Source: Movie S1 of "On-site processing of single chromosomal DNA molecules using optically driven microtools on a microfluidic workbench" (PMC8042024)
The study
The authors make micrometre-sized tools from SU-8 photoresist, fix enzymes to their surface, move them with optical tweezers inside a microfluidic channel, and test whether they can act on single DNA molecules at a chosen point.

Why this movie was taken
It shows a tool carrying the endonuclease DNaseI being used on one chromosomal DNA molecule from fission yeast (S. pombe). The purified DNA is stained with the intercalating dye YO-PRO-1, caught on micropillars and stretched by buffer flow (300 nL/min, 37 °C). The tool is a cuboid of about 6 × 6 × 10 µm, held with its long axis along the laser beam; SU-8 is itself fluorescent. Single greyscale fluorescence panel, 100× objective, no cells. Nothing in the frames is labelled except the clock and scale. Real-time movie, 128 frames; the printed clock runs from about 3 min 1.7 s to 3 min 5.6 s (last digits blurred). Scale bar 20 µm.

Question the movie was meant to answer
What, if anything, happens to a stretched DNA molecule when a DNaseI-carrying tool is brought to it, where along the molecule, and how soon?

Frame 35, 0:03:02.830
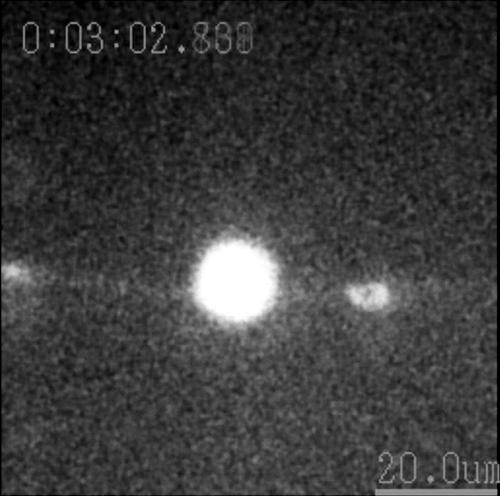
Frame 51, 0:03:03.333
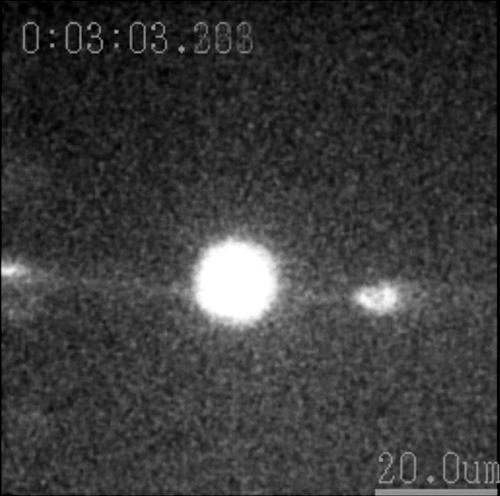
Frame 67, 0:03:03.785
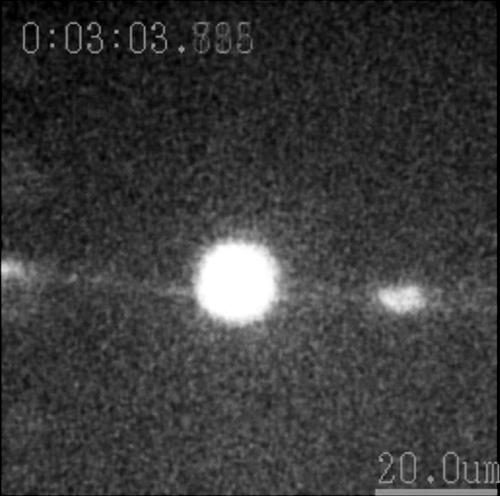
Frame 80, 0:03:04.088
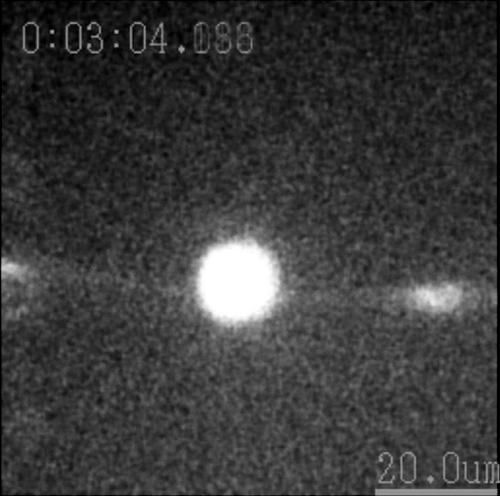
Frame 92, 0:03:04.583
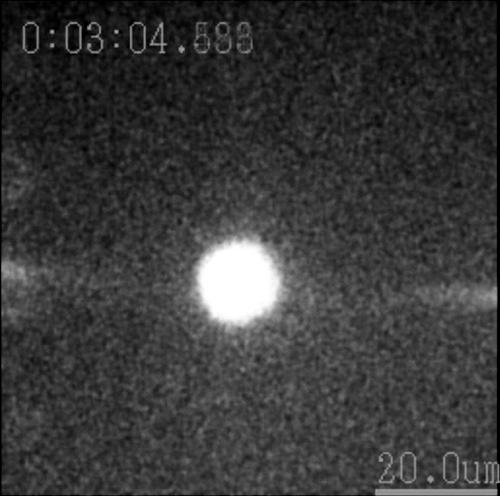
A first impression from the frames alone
The bunch accelerates smoothly for over a second instead of jumping to flow speed. Seen in frames: the bunch is nearly still at frames 40-51. It then moves about 1 pixel per frame around frames 59-66, about 3 around frames 77-84, and faster still as it leaves the field. The rise looks gradual, without a step, when counted by frame number. Established: at this scale inertia is negligible, so fully freed DNA should reach local flow speed almost at once. Inference: something still restrained the bunch while it sped up, so the start of sliding is probably not the moment of a complete cut. DNA paying out across the tool, a slipping entanglement or progressive nicking could each give such a yielding link. The onset of movement, the obvious visual cue for cutting, may therefore give too early a cutting time.

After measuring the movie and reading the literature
DNA starts sliding before it is fully cut
In the one recorded event, a DNA clump downstream of the enzyme-coated tool speeds up gradually for about 1.4 seconds instead of jumping to full speed, and a faint strand still joining it towards the tool suggests that its first movement was not yet the complete cut.

There is one event, one movie and no control: no enzyme-free tool, no known instant cut and no particle that reports flow. The claims below concern this event only.

When the stage carries the stretched DNA against the DNaseI tool, the DNA bends at the tool and a bright clump downstream begins to slide. The gradual speed-up is real. The recording averages over about four frames; after undoing this, the clump rests until frame 40, creeps at about 4 um/s, reaches about 20 um/s near frame 77 and perhaps 39 um/s as it leaves. A sudden start at constant speed fits far worse than an accelerating curve. Whether the rise is smooth or has kinks near frames 61 and 74 is open.

Freed DNA has negligible inertia (established), so slow movement points to a restraint. A direct test agrees. DNA cut at the tool when sliding began should have carried its rear end past the tool-side strand region by frames 76-86, yet signal there remained at frames 86-92 and was lost at 93-99. A later cut fits better than an onset cut for each contact point tried, in 92% of resamplings at the central one, and artificial onset cuts were recovered correctly. The advantage shrinks if contact lay at the far upstream edge of the tool's glare.

The moment of complete parting is not settled. The following-rear model gives frame 77 for central contact but allows 52-104; disappearance in place at 94 fits better still. In my first version I placed it at frames 109-113, because the trapped tool jumped back 3.7 px and the upstream clump brightened at frame 113. Further checks weaken that: the near strand was already empty at 93-99, the upstream strand did not recoil after 113, and an image shift cannot be excluded. A focus change was not seen.

What held the DNA is untested. It may have slipped across the tool, unravelled from a clump or yielded through nicks. A flow change remains possible. Nothing here shows that enzyme rather than tension or light made the break; untreated tools broke 11% of molecules.

The paper shows the event as three frames and reports 1.2 +/- 0.8 s to cut, without defining the end point in the text read. This movie is compatible with that range and does not show it to be wrong. Accelerating, friction-limited DNA release is known from phage, and DNA sliding over an edge from a silicon nitride device. What remains is a modest caution: here, first movement was probably not the complete cut.

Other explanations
A. Complete cut at first movement, tail dragged away (about 12%). For: paper's cartoon. Against: graded speed; onset-cut model disfavoured.
B. Slow yielding, then complete cut at about frames 72-94 (about 45%, the leading timing). For: rear-model optimum 77-85 for x 237-280; speed kink near 72-74; upstream strand near the tool (x 130-175) falls from 266 to 111 counts around frame 80; x 300-325 clears at 92-94. Against: clump keeps accelerating after 77; upstream clump keeps dimming when a free stump should recoil.
C. Final parting only at about 109-113 (about 30%). For: trapped tool's largest x change, -3.7 px, at 113, against at most 1.3 px before frame 100; upstream clump brightens from 53-58k to 86-96k counts, step at 113; weak strand at x 325-350 persists at 100-108, +216 [95, 348], then -11 at 109-116. Against: x 300-325 is already empty at 93-99; upstream strand shows no recoil after 113 (116 before, 139 and 150 after); image shift at 113 is not excluded (ring dx -3.1 +/- 3.7, clump -0.1 +/- 4.1 px). Focus change was looked for and not seen (tool edge width 10.5 to 10.7 px).
D. Right clump unravelling supplies the lengthening leash (about 25% as the restraint in B or C): raw signal falls about 13%, template amplitude is constant.
E. Flow rose, or clump entered a faster layer (about 10%): no tracer; no defocus of the clump.
F. Averaging artefact (under 2%).

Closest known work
Nearest: PMC8042024 (source, opened): same event, no release kinetics. 
PMC4705685 (opened passages): tensioned DNA slides over a silicon nitride edge, with pauses at bound proteins. Same: DNA sliding over a solid tool. Differs: magnetic bead, no nuclease cut, no runaway.
PMC10450192 (opened passages): DNA exit from phage phi29 starts very slowly and speeds up exponentially, initially limited by DNA-DNA sliding friction. Same: friction-limited, accelerating release. Differs: capsid, different forces.
PMC10482287 (opened passages): DNase I delivered to adsorbed DNA; no release motion.
PMC6432451 (opened for hook/post terms): nothing relevant found.
Established knowledge, no paper opened: DNA unhooking from posts accelerates like a rope over a pulley.
Left as new: only the measured speed-up and the outlasting strand in one DNaseI-tool event.

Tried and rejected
Dating the parting to frames 109-113: withdrawn, because the x 300-325 strand was empty at 93-99, the upstream strand did not recoil, and an image shift is not excluded. Trailing-edge threshold tracking too noisy. First template matcher crashed, rerun in a check. Centroid speeds after frame 84 rejected for edge truncation; they falsely slow. Kymograph uninformative. Strand window x 292-312 dominated by tool glare. Earlier stage check on the ring ambiguous, as was its bootstrap. Simulated flow speed unusable as a yardstick. One literature search refused because the quota was used.

